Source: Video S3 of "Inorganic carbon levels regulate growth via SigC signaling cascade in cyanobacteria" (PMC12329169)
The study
The authors work with the cyanobacterium Synechocystis sp. PCC 6803. They compare a control strain (GT-T), a strain lacking the small ω subunit of RNA polymerase (ΔrpoZ), and ΔrpoZ lines carrying an additional mutation, in ambient air and in air enriched with CO2.

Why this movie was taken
It belongs to a set of live recordings that follow individual cells of each strain in each gas condition. This one shows ΔrpoZ in high CO2. Cells were grown for one day in high CO2, diluted, and imaged in a chamber at 32 °C, under constant light (40 μmol photons m-2 s-1), in air with 3% CO2. Wide-field microscope with a colour camera; no fluorescent marker is mentioned. Single panel. One image every 2 min; the legend states 14 h of imaging, but the printed clock (HH:MM) in this file runs from 00:00 to 08:08. Scale bar 5 µm.

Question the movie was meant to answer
How do individual ΔrpoZ cells behave over several hours in 3% CO2, in growth, division and appearance?

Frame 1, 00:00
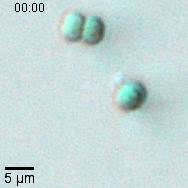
Synechocystis is a single-celled cyanobacterium that fixes CO2 with Rubisco inside carboxysomes, powered by thylakoid photosynthesis. Its chlorophyll and phycobilisomes give the unstained cells their contrast here. In other work the near-spherical cells are slightly ellipsoidal, begin to constrict early in their cycle, and divide at right angles to the previous division [PMC5310064]. In air they spend energy concentrating inorganic carbon. At 3% CO2 that need largely falls away, and wild-type cells usually grow faster if they rebalance gene expression. The small ω subunit, encoded by rpoZ, helps assemble RNA polymerase and, in cyanobacteria, favours recruitment of the primary σ factor [PMC3985657]. Earlier work found that ΔrpoZ acclimates poorly to high CO2, so this movie asks whether individual cells still grow, divide and keep their pigment.

These cells have already had a day in high CO2. One pair is caught late in division, or just after it: two flattened halves face each other across a deep, complete-looking cleft, so this strain could at least bring division this far. The other cell is round with no visible constriction, probably between divisions, and a small pale body of unknown origin already lies against its flank. All are well pigmented and smooth in outline, with no sign of lysis. The round cell is about 5 µm across and each half of the pair about 3.4 by 4.6 µm, large for a species typically 2–3 µm, although blur inflates this. A single frame cannot show whether growth is continuing.

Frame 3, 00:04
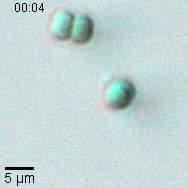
The cells show no measurable growth or division over these four minutes, as expected for an organism whose cycle usually takes many hours, even at high CO2. The two halves of the pair stay pressed together across the same cleft, with their facing sides still flattened. If septation is complete, the daughters have not yet begun to round up, which requires slow synthesis and remodelling of the peptidoglycan wall. The single cell remains round with no visible furrow, and pigmentation and outlines are unchanged.

The pair and the single cell shift together by nearly 2 µm, keeping almost the same spacing and orientation. That points to drift of the sample or stage; pilus-driven twitching, known from motile Synechocystis strains, would normally move cells independently. This interval therefore says nothing yet about whether ΔrpoZ growth is impaired; it only gives a stable baseline of intact, pigmented cells.

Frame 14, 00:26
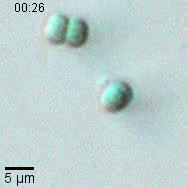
The single cell now looks slightly oval instead of round, with no furrow yet. Synechocystis usually lengthens a little before it constricts, so this could be a cell heading toward division. The change is small, though, and 22 minutes is short: even a cell doubling in 8–12 h would gain only about 1% in diameter. Part of the new shape is therefore probably an already ovoid cell rolling slightly, or a focus change, and a later furrow across the long axis would favour true pre-division elongation.

The pair shows no resolvable growth. Its halves keep the same overall length, flattened inner faces and cleft, so neither rounding up nor separation has begun. Wall remodelling at the septum is either slow or stalled, and this interval cannot tell which. Both the pair and the single cell stay well pigmented and intact, so ΔrpoZ shows no acute bleaching or lysis in 3% CO2. They again drift together, with little sign of independent motility.

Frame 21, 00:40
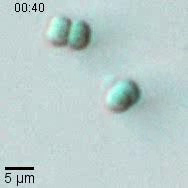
The single cell is probably tipping over and exposing a long axis that was partly hidden, so it may be further into its division cycle than it seemed. Its outline lengthens steadily to a clear oval, by just under 10% in 14 minutes, and a faint dent shows on one flank. Wall growth in a cell that doubles over hours would add only a percent or two in that time. The cell also shifts by just under 1 µm relative to the pair, mostly along its new long axis, which fits a roll. My first reading, a round cell between divisions, is therefore doubtful, since a cell seen end-on along its division axis also looks round. If the dent is an early furrow, it should deepen across the middle.

The pair keeps its length and cleft, so its daughters still show no rounding or separation. All the cells remain pigmented and intact.

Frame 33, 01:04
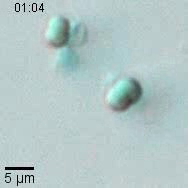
One daughter of the pair bursts between 00:58 and 01:00, with no loss of pigment or shape beforehand. That speed fits sudden failure of the wall and membrane under turgor; bleaching by pigment breakdown normally takes many hours. The peptidoglycan shell probably survives, since a pale ghost keeps the daughter's outline with a scrap of pigment inside. A pigmented mass lies just outside, near the junction with its sister, so the breach may be at the septal edge, where hydrolases cut the wall during separation. Free phycocyanin should disperse within seconds to minutes, but the mass persists at 01:04, so it is probably thylakoid fragments or tangled cytoplasm. The sister stays intact, which supports completed septation.

The single cell's dent has become a clear notch between two lobes, favouring a dividing cell that is still tipping into view. One lysis cannot show whether ΔrpoZ or 3% CO2 caused it, but intact pigmentation evidently did not guarantee survival.

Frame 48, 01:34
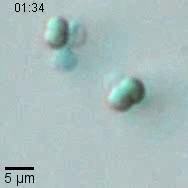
The spilled contents of the burst daughter are rounding up rather than dispersing. By about 01:14 the loose mass has become a compact, smooth-edged body roughly 4 µm across, and it still holds pigment over half an hour after the lysis. A boundary that smooth suggests resealed membrane enclosing phycobilisomes and thylakoids, pushed out through a hole in the wall. This fits better than the loose fragments I proposed earlier, although settling into focus could also sharpen it. The wall ghost keeps its outline and its scrap of pigment, so peptidoglycan breakdown is slow.

The surviving sister stays pigmented and now shows a faint waist across its long axis, at right angles to the old cleft. Synechocystis normally alternates perpendicular division planes, so this may be its next septum starting, if the waist persists.

In the other cell the notch between the lobes is somewhat clearer, and the opposite flank begins to dip. That supports a furrow encircling the cell, though some tipping may still contribute. Neighbouring lysis has not visibly harmed either cell.

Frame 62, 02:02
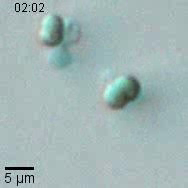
The surviving cells stay intact and pigmented, and neither clearly advances through division in these 28 minutes. The notch between the lobes of the dividing cell persists without clearly deepening, and a faint dip remains on its opposite flank, so the furrow may run further round the cell than one side shows. The cell is about 6.2 µm long, barely more than half an hour earlier, so any growth is still within blur. Furrowing is therefore too slow to resolve here or stalled; septum synthesis in this species normally takes hours.

The shallow waist on the surviving sister's free flank also persists, at right angles to the old cleft and without visible deepening. Its lasting through half an hour of focus changes supports an early furrow in the expected perpendicular plane, although the flank against the ghost shows no matching dip.

The burst daughter's contents stay pigmented about an hour after lysis, still tapering toward the junction between ghost and sister. That persistent neck suggests the extruded material is still tethered at the breach, and its slow loss favours membrane-bound or tangled thylakoids over free pigment. Whether a resealed membrane encloses it remains unproven. The empty wall keeps its outline and pigment scrap, so no rapid digestion of the peptidoglycan is visible.

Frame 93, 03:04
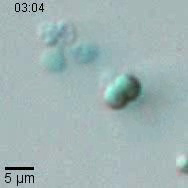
The surviving sister also lyses, between 02:30 and 02:32, about 90 minutes after the first daughter and again without bleaching beforehand; it still carries the shallow waist on its free flank when it bursts. Its wall remains as a pale, granular ghost beside its sister's, while most of its pigment lies just beyond the older ghost. The spill is already a coherent mass about 5.5 by 4 µm in the first image after rupture and tightens only slightly by 03:04, so the contents come out as a cohesive body. Its position fits a breach near the shared junction, which strengthens the idea of a weak septal wall, though the rupture itself is not resolved. The long delay argues against one break opening both cells; both daughters may have inherited defective wall. The first extruded body keeps its pigment two hours after lysis.

The dividing cell stays intact and pigmented, so lysis is not yet general. Its lobes look better defined, with the faint dip opposite the notch still there, consistent with slow furrowing, but it does not measurably lengthen in this hour. Another cell has entered from outside the field, probably by drift.

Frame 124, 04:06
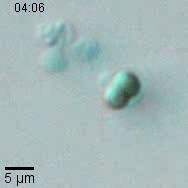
The surviving dividing cell gets through another hour without bursting or bleaching, and it now appears to elongate slightly. Its two lobes stay joined, but their overall length rises from about 6.2 to 6.4 µm while the long axis turns a few degrees, so slow growth or a little more tipping are both possible. The notch persists on one flank while the opposite dip fades. Shaded contrast could hide a shallow groove there, so an encircling furrow remains unproven. Four hours without separation is compatible with slow septum synthesis, and does not by itself show an arrest. Without the control strain, it cannot be assigned to losing ω.

Both extruded bodies keep their pigment and position, the first about three hours after lysis. The slow loss still favours retained thylakoid material, and the ghosts show that much of the wall resists digestion.

The visiting cell wanders across the field in about 20 minutes and is gone by 03:26, while its neighbours stay put. Its net speed is about 1.5 µm/min, but it jerks, stepping back by 3–4 µm at 03:10 and again at 03:20. Stage drift cannot explain this. An unattached cell jostled by Brownian motion in a slow flow is enough, since a free body of this size should diffuse several µm in two minutes; pilus-driven twitching is possible but not needed. It is intact and only about 3 µm wide, so the residents' large size may not be universal.

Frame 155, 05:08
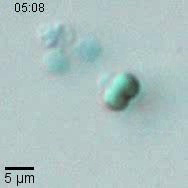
The surviving cell holds its wall and pigment for another hour without visibly advancing its furrow. Its lobes stay joined at nearly the same length, about 6.5 µm, and the notch neither deepens clearly nor reaches the opposite flank. The small change in length is within blur, so this hour alone shows neither growth nor arrest. Five hours without separation means that septation is at least slow, in a cell that still holds turgor.

A pale body about 2 µm wide sits against the flank opposite the notch, as it has since the recording began. It was there before either neighbour burst, so it is not their spilled contents; an older fragment stuck to the cell, or an old bleb, would fit. A bleb at a weak wall site would be expected to swell, and this one does not clearly do so.

The sister's extruded contents become rounder and more even as their tail toward the ghosts shortens. They also absorb roughly a fifth less light relative to the background than an hour ago, and the older body slightly less, while the intact cell shows no such loss. That suggests a soft, cohesive, probably thylakoid-rich mass slowly losing pigment by leakage, disassembly or bleaching. Both ghosts persist.

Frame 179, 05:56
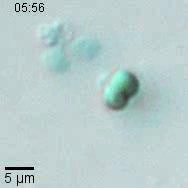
The surviving cell stays intact and pigmented but still does not separate, now nearly six hours into the recording. It is slowly lengthening: about 6.7 µm now against 6.2 µm at 03:04, while its width across the middle has not measurably changed. Elongation without widening fits wall growth along the division axis, though residual tilt could contribute. The notch looks sharper from about 05:40, with a dark crease reaching a little further between the lobes, but the opposite flank shows no matching indentation that persists. This could be slow ingrowth of the septal wall, or slight changes in focus or tilt.

The pale body beside this cell does not swell, and a thin gap seems to separate them, which makes a fragment lying alongside more likely than a growing bleb.

Both extruded masses persist with soft, blurred edges. The sister's again tapers toward the ghosts, so the rounding I described at 05:08 was not lasting. Both absorb slightly less than before even allowing for the brightening background, so slow pigment loss probably continues. The ghosts also remain, showing that wall breakdown is still slow.

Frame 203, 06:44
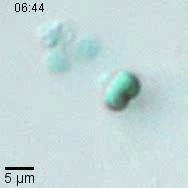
The surviving cell remains intact, strongly pigmented and undivided over these 48 minutes. Its length creeps up by about 2%, too little to trust alone but in line with the slow elongation of the previous hours. The crease between its lobes softens into a broader, shallower notch by 06:44. A growing septal wall should not retreat, so the sharpening I noted around 05:40 was probably focus or tilt, not renewed ingrowth. The cell thus seems to be growing slowly without yet closing its septum, and it evidently retains its envelope and turgor.

The extruded masses look slightly fainter and their edges remain diffuse, while the intact cell beside them keeps strong contrast. Measured against the brightening background the further loss in this interval is small, but it continues the decline of the past two to three hours. That fits slow pigment loss from exposed thylakoid material, perhaps by leakage, phycobilisome disassembly or photobleaching. Both ghosts persist more than four hours after the second lysis, and the pale body beside the survivor still does not swell, which further weakens the bleb explanation.

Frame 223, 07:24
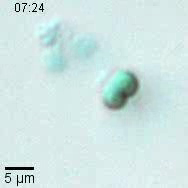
The surviving cell remains intact, strongly pigmented and undivided, well past seven hours, and keeps elongating slowly. It is now about 6.9 µm long, another 2% in 40 minutes and roughly a tenth more than at 03:04, with no clear widening. Its crease looks tighter and darker again, while the opposite flank stays smooth. The notch has sharpened and softened before, so this is not by itself evidence of new septal ingrowth; the septum is closing too slowly to resolve, or has paused while the cell grows.

The extruded contents continue to lose pigment. The body nearer the survivor held a denser patch until about 07:10, but by 07:24 it is paler and more even, with a poorly defined edge. The loss remains when the brightening background is allowed for, although defocus could contribute. Slow leakage, disassembly or bleaching of phycobilisomes and thylakoids, with no living cell to repair them, would fit.

The ghosts persist, and the pale body still lies across a thin gap from the survivor without clear swelling.

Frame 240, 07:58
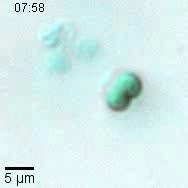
The surviving cell stays intact, strongly pigmented and undivided for another 34 minutes, and its slow elongation continues to about 7.0 µm. The flank opposite the notch dips slightly around 07:36-07:40 but is smooth again by 07:58, as has happened before, so furrowing is still too slow to resolve, or paused, after almost eight hours.

Among the remains of the lysed pair, the first daughter's empty wall shows again as a thin, pale ring about 2–3 µm wide beside its sister's granular ghost. It has been there since that cell burst, and its changing clarity follows focus, so nothing here points to a swelling vesicle. Its survival nearly seven hours after lysis shows how slowly the peptidoglycan shell is dismantled without a living cell.

The extruded body nearer the survivor stays as pale as at 07:24 and shows no lasting recovery of contrast, which keeps slow pigment loss the better explanation than focus. Both bodies still hold pigment more than five hours after the second lysis, which again favours retained thylakoid material.

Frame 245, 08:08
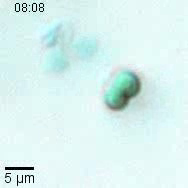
The surviving cell ends the recording intact, pigmented and still joined as two lobes, about 7.1 µm long. That is nearly a fifth longer than at 01:04, when it had tipped into view, with no clear widening, so it has probably grown slowly. A shallow waist opposite the notch appears between 07:58 and 08:00 and stays to 08:08, so the furrow may run further around the cell than the smooth flank suggested. Septal wall cannot grow in within two minutes, however, and the pale body beside the cell blurs at the same moment. A focus change revealing an existing groove is therefore likelier than a sudden step in division.

The first daughter's thin wall ring, the sister's granular ghost and both pigmented masses persist.

Over eight hours, two of the three original cells lysed with their pigment intact, and the third elongated slowly without separating. That fits failing envelope integrity and delayed septation in ΔrpoZ at 3% CO2, perhaps through misregulated wall or division genes. Three cells, two of them sisters, cannot establish that cause.

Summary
Synechocystis grows by photosynthetic carbon fixation, divides by building a wall across its middle, and relies on that wall to resist turgor. Losing ω makes recruitment of the primary σ factor inefficient [PMC3985657], and so can misbalance these processes at high CO2. At 00:00 a late-dividing or just-divided pair and a third cell were intact and pigmented. One daughter burst at 00:58-01:00 and its sister at 02:30-02:32. Both left pale wall ghosts and extruded pigmented bodies that lasted to 08:08, although the bodies slowly lost pigment.

The third cell tipped into view as two joined lobes and survived without separating. From 01:04 to 08:08 it lengthened steadily from about 6.0 to 7.1 µm, nearly a fifth, with no clear widening, and its notch is deeper at the end. Slow growth along the division axis is the likeliest reading, though residual tilt could contribute.

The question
The movie answers this partly. In 3% CO2, two of three resident ΔrpoZ cells lysed abruptly while fully pigmented (01:04 and 03:04 show the results). The third stayed intact and pigmented, grew slowly and completed no division in eight hours (01:04, 04:06, 06:44, 08:08). Gradual bleaching did not precede death. The paper's companion recordings give context. GT-T cells in 3% CO2 start smaller, and two pairs become clusters of eight lobes by about eight hours, with no lysis. Both ΔrpoZ suppressor lines in 3% CO2, and ΔrpoZ in air, also divide without visible lysis. Lysis here is therefore clear and fits a fault that needs both the loss of ω and high CO2. Delayed division is likely. But each condition is a few chosen cells in one movie, two of ours were sisters, and there is no population rate. The file also stops at 08:08 of the stated 14 h.

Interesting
First, both sisters burst about 90 minutes apart, with contents emerging near their shared junction. The second carried a shallow waist at right angles to the old cleft, the plane expected for the next division [PMC5310064], so it may have failed while starting a new furrow. Inherited wall weakness or faulty septal hydrolysis could explain the lyses. In the companion recording with ampicillin, which blocks wall synthesis, a control cell also bursts abruptly while its neighbours stay undivided; the likeness supports a wall defect without proving it. I am confident of the lysis, but not of the breach site. Fluorescent D-amino acids, a membrane-impermeant DNA dye, faster imaging and osmotic support could test it.

Second, the extruded bodies stayed cohesive for over five and seven hours, while their light absorption relative to the background fell by roughly a third by 07:24. Spilled pigment also lingers for hours beside the ampicillin-treated cells, so persistence is not special to ΔrpoZ. Thylakoid-bound pigment or a resealed membrane would fit; leakage, breakdown or bleaching could cause the fading. Membrane dye plus separate chlorophyll and phycobilin fluorescence would tell, and electron microscopy could show any enclosing membrane.

Third, the residents are large: each half of the pair was about 3.4 by 4.6 µm, while a passing cell, and cells in the GT-T and air recordings, are nearer 2–3 µm. The survivor kept elongating while joined. Delayed septation could let ΔrpoZ cells enlarge before some fail. Confidence is low to moderate, given blur and few cells. Measuring cell volumes, tagging FtsZ, and following many cells of ΔrpoZ, GT-T and a complemented strain in both gases would test it.

